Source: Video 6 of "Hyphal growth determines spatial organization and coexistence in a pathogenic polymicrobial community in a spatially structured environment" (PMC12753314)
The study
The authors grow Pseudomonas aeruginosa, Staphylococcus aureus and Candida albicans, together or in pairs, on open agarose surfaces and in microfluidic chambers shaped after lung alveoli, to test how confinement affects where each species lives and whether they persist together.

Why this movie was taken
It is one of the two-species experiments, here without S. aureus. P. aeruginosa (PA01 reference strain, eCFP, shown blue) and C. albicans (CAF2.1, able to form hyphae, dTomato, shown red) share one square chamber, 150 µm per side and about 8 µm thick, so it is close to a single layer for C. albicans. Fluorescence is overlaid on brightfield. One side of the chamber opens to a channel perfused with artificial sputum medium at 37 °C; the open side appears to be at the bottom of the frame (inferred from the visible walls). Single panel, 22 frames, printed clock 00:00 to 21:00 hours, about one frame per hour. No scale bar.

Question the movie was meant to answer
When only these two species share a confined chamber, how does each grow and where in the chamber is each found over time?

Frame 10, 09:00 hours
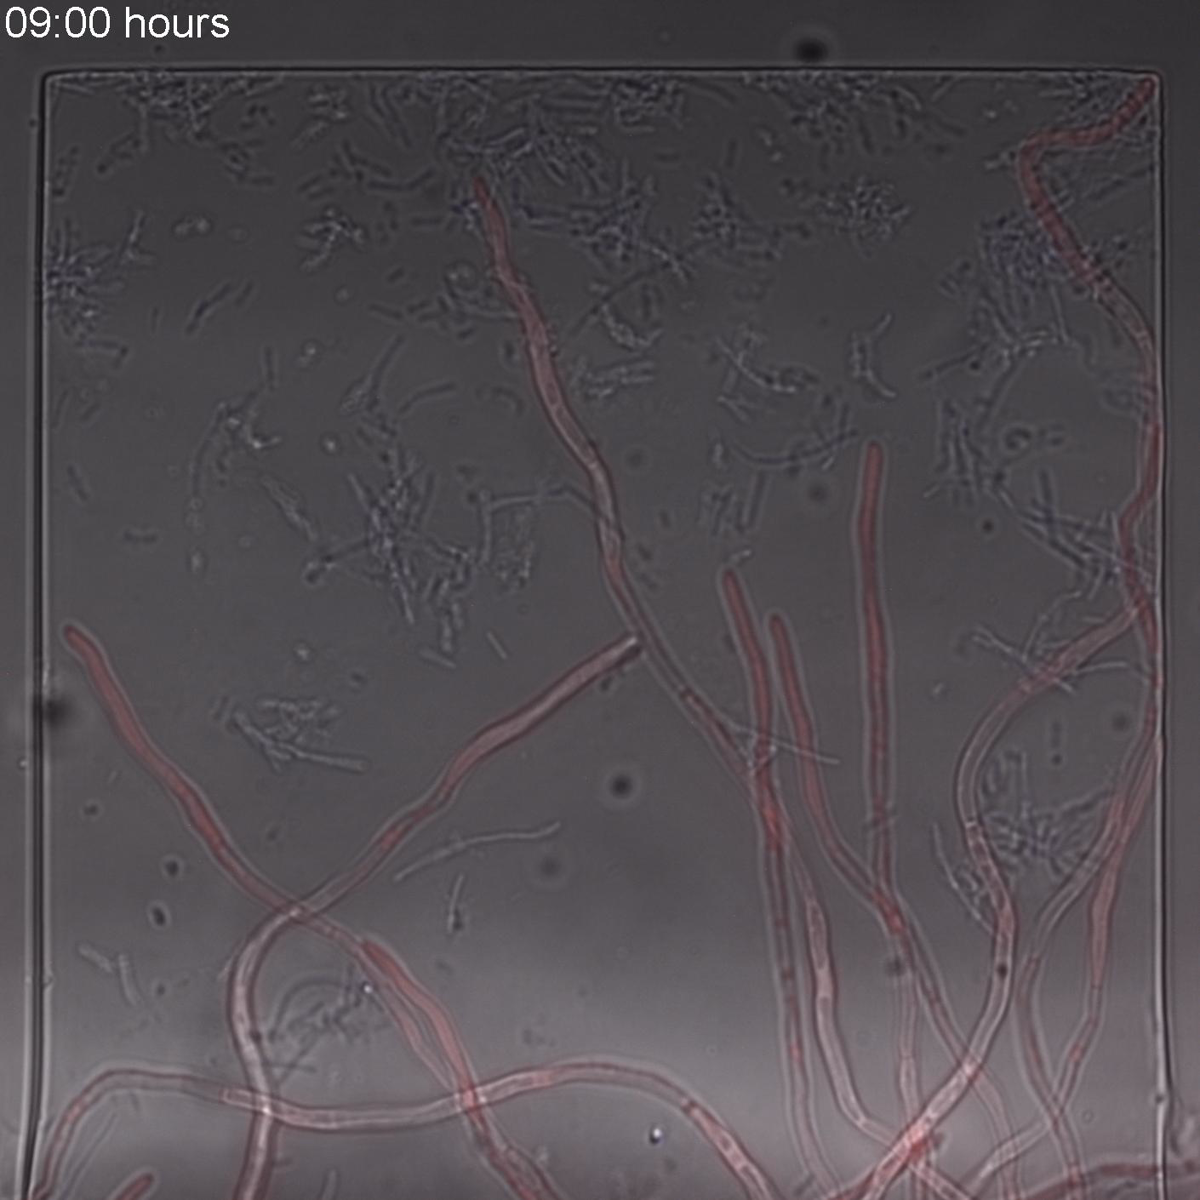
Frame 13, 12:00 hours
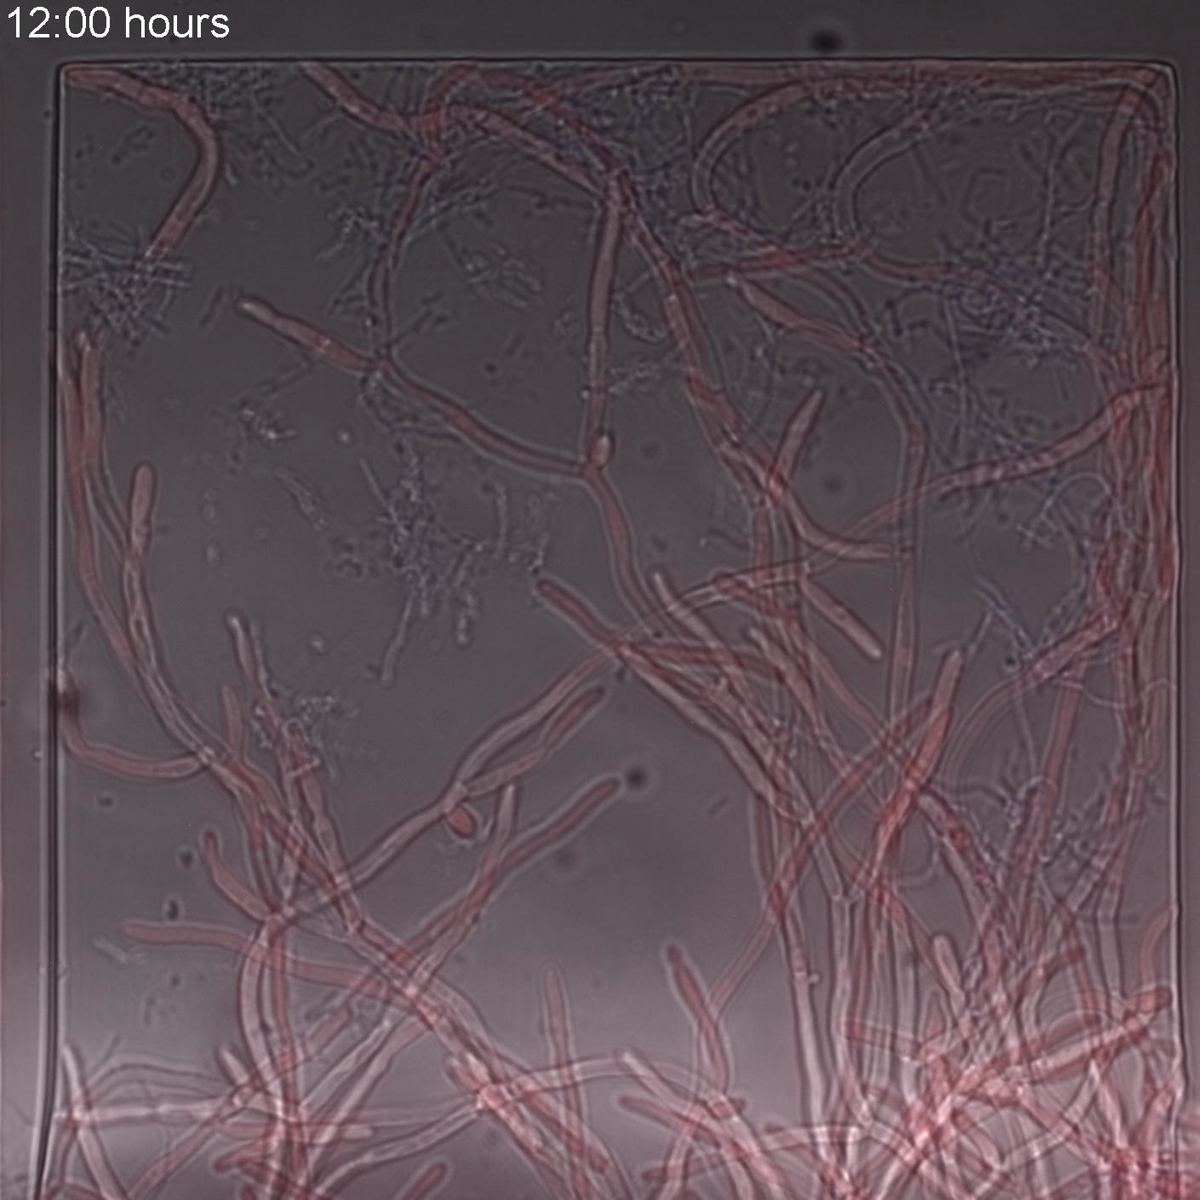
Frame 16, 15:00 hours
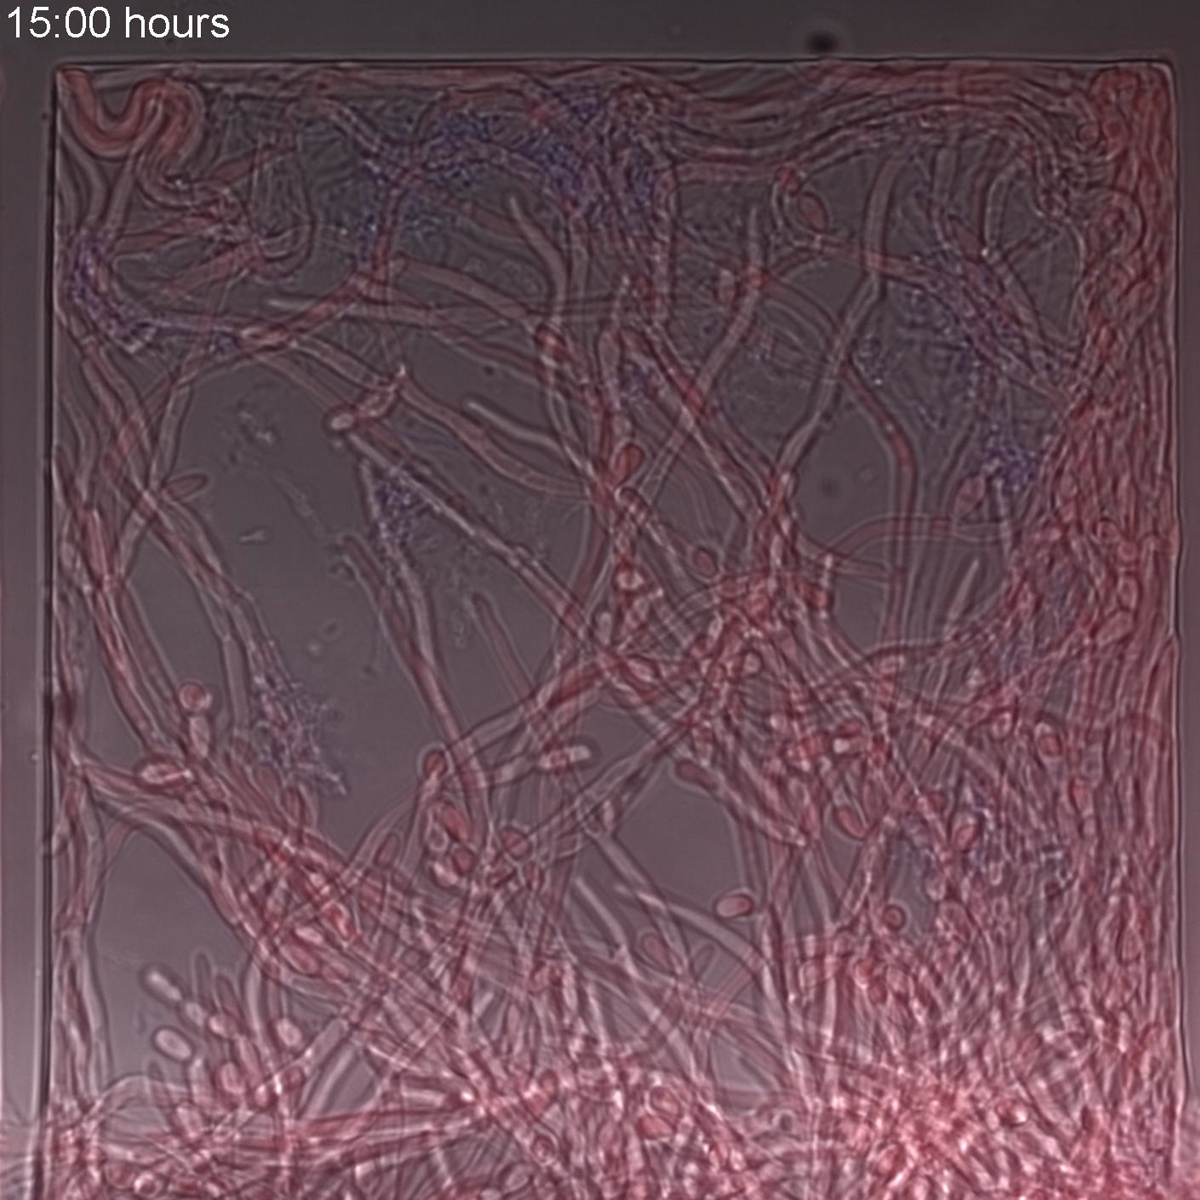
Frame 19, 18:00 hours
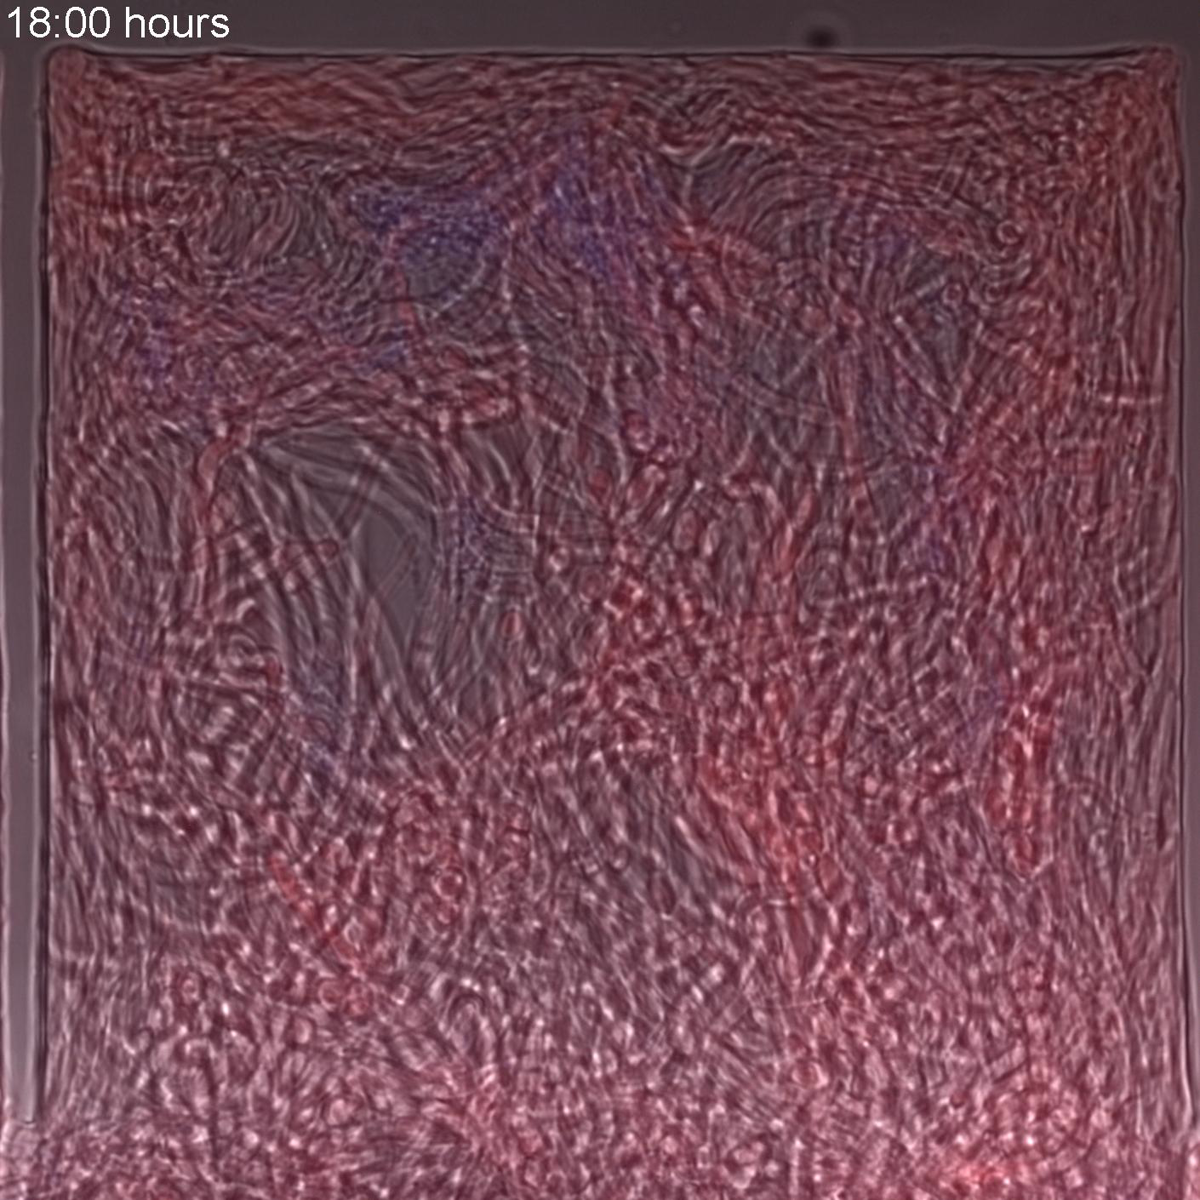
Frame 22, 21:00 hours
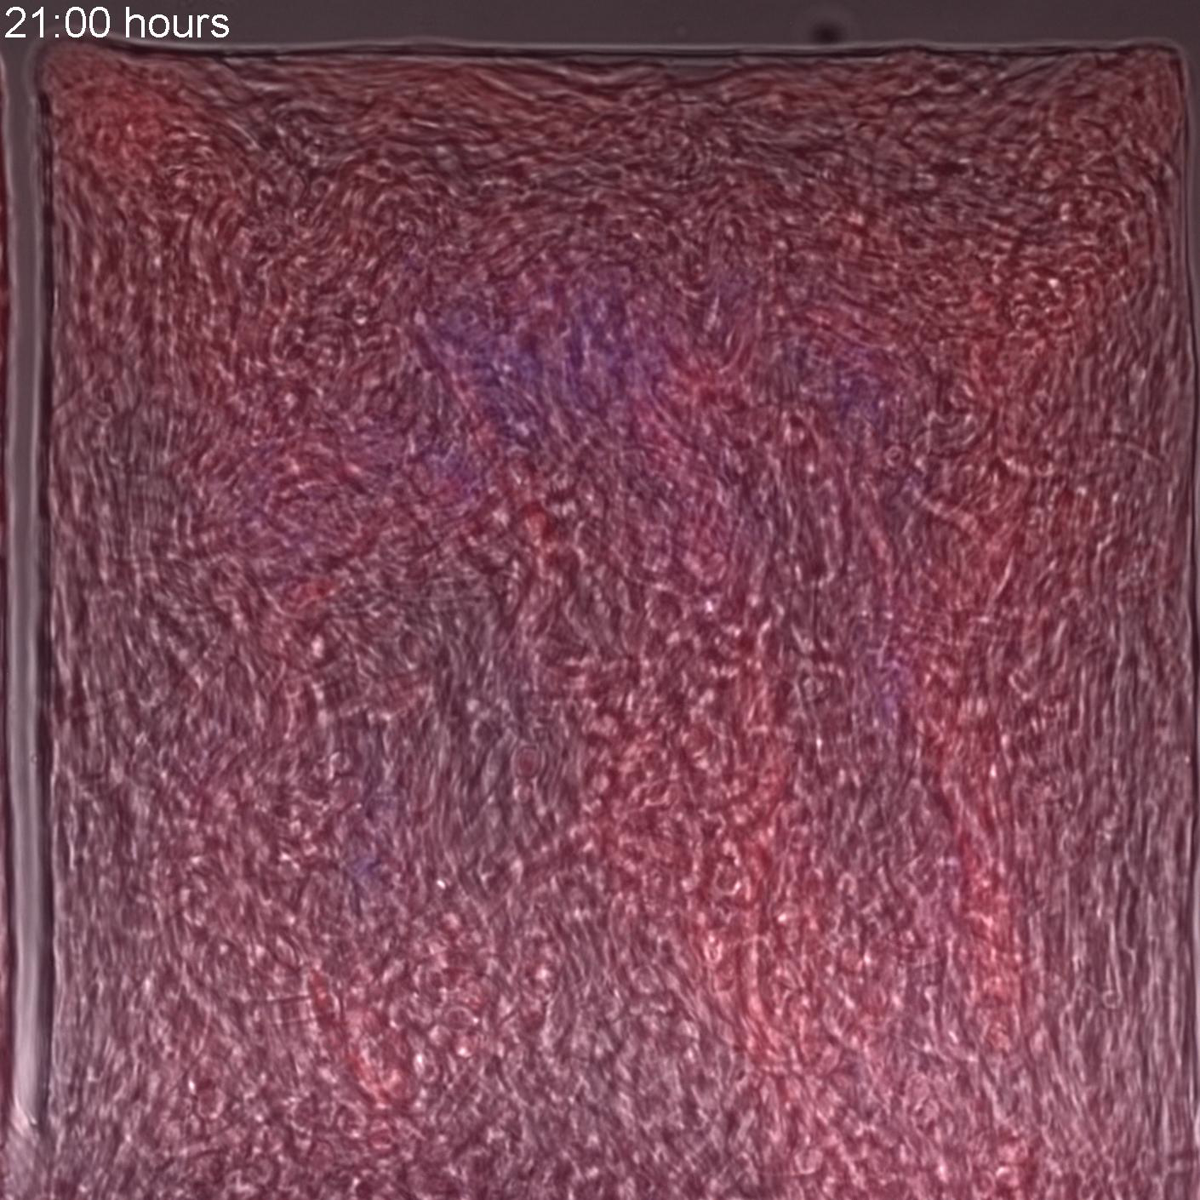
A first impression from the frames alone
Visible mat expansion is strongest at the closed end, farthest from the medium supply. Seen: fungal streaks and eCFP patches slide about 20 µm toward the mouth between 18:00 and 21:00. Most of the speed is gained near the closed end, and the rest moves almost as a block. Established: growth fed by diffusion from one opening should be fastest near that opening, and uniform in-plane growth should make speed rise steadily toward the mouth. Inference: nutrients still reach the end, or older mouth-side cells have stopped expanding, or mouth-side growth goes into depth, or hyphae stored under compression at the end are relaxing. Each implies a different control of confined fungal growth.

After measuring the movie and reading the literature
Fungal mat expands mostly beside chamber walls
In one packed dead-end chamber the fungal mat slid toward the opening almost as a block for two of the last three hours, gaining most of its speed in a thin layer at the closed end rather than near the food supply; why it does so is not shown.

The cause of this motion could not be tested: there are no depth stacks, no view of the channel, only hourly frames, and the yeast-locked movie was unmeasurable. What follows separates the motion, which is seen, from its explanation.

By 18 h the chamber is packed with C. albicans hyphae carrying patches of P. aeruginosa. In 3 of 3 intervals from 18 to 21 h, mat about 10-23 µm from the closed wall already had 61-90% of the top speed (38-44 px/h, 5-6 µm/h). The near-flat, block-like profile holds in 2 of those 3; in the last, speed climbs steadily toward the mouth. The chamber hardly moves, and red and blue tracked separately agree in the upper half. The first reader's focus on the closed end is too narrow: mat also moves inward from both side walls, most strongly far from the mouth.

The pattern is not general. It recurs in 4 of 4 late intervals of Video 5 (0 of 7 earlier) and 3 of 5 in Video 2, but in 0 of 4 in Video 1 and 0 of 5 in Video 7. In Video 5 it occurs without inward motion from both sides.

Best-supported cause, about even odds: wall-lining hyphae keep growing and push the older mat. At 17-19 h, in 2 of 2 intervals, the upper mat moved about twice as fast as the mouth, unlike a mat pulled from outside. However, the two intervals before that show no such excess, and open voids may have absorbed motion. The end band gains red while exporting, with a production proxy near 0.5 per h against 0.02-0.08 in the two bands nearest the mouth. This is near the paper's mean maximum C. albicans rate of about 0.4 per h, whose error bar is wide. Band content had nearly levelled by the last hour. Red intensity is only a proxy.

The strongest rival is in the paper: after 18-20 h, channel biomass can peel contents out (SI Fig. 3). End-wall gaps and the faster mouth after 19 h fit late pulling, and side-wall convergence could be necking. Elastic release and growth into depth also remain possible.

The source paper reports that hyphae line edges and displace other species, shown in Figs 4 and 5. I found no velocity profile there, though the greyscale copy of Fig. 4 was not opened. Searches found no such profile. What is new is a measured motion extending the paper's own mechanism, from one chamber with partial repeats in two.

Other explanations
1. Biomass in the channel pulls the mat out (about 0.25 as main cause; plausible late contributor). For: SI Fig. 3 shows box contents peeled out after 18-20 h; end-wall gaps; mouth fastest after 19 h. Inward side motion could also be necking of a pulled strip, so it does not decide. Against: upper mat faster at 17-19 h; the end band refills.
2. Elastic release of hyphae packed at the end (about 0.1). For: folds and a bright corner. Against: band red content rises while exporting, until it levels at 20-21 h.
3. Mouth-side growth goes into depth (about 0.12 as main reason for the flat profile). For: no depth data, and projected red may saturate physically in a full layer. Against: red production proxy is lowest there.
4. Drift, focus or tracking artefact (under 0.03): walls still, and the same method gives different profiles elsewhere.
5. Void filling hides uniform growth: probably part of the profile before 20 h (voids visible); from 19 to 20 h, with little void left, the profile is still nearly flat.

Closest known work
Nearest, opened in passages: PMC12753314 (source). Same: hyphae occupy and grow along the walls and closed end and displace other microbes. Left as new: a measured velocity profile showing closed-end speed gain and its timing, in one chamber with partial repeats in two.
PMC12919227 (opened in passages): colony theory with nutrient-dependent biomass redistribution; no confined mat.
Abstracts only: PMC6624017 (boundary-fed yeast monolayers, glucose gradients correlated with growth); PMC7481688 (single confined hyphae); PMC11809470 (growth-induced pressure in yeast). Five searches returned no such profile, but coverage is limited to openly licensed titles and abstracts.

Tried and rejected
Brightfield-only correlation fails over much of the upper mat, so fluorescence was combined with it. A first multi-movie run gave no output and was repeated at half resolution. The first Video 2 pass hit the 84 px limit and was repeated with a wider range. Phase correlation of the top strip gave spurious shifts and was replaced by a wall-profile match. A 'closed end only' reading was rejected: side walls also show inward motion. Pulling from the start was judged unlikely from 17-19 h, but late pulling was not rejected. My first draft counted interior convergence as evidence against pulling; necking could also give it, so this was withdrawn. Video 8 is not used as a negative control.

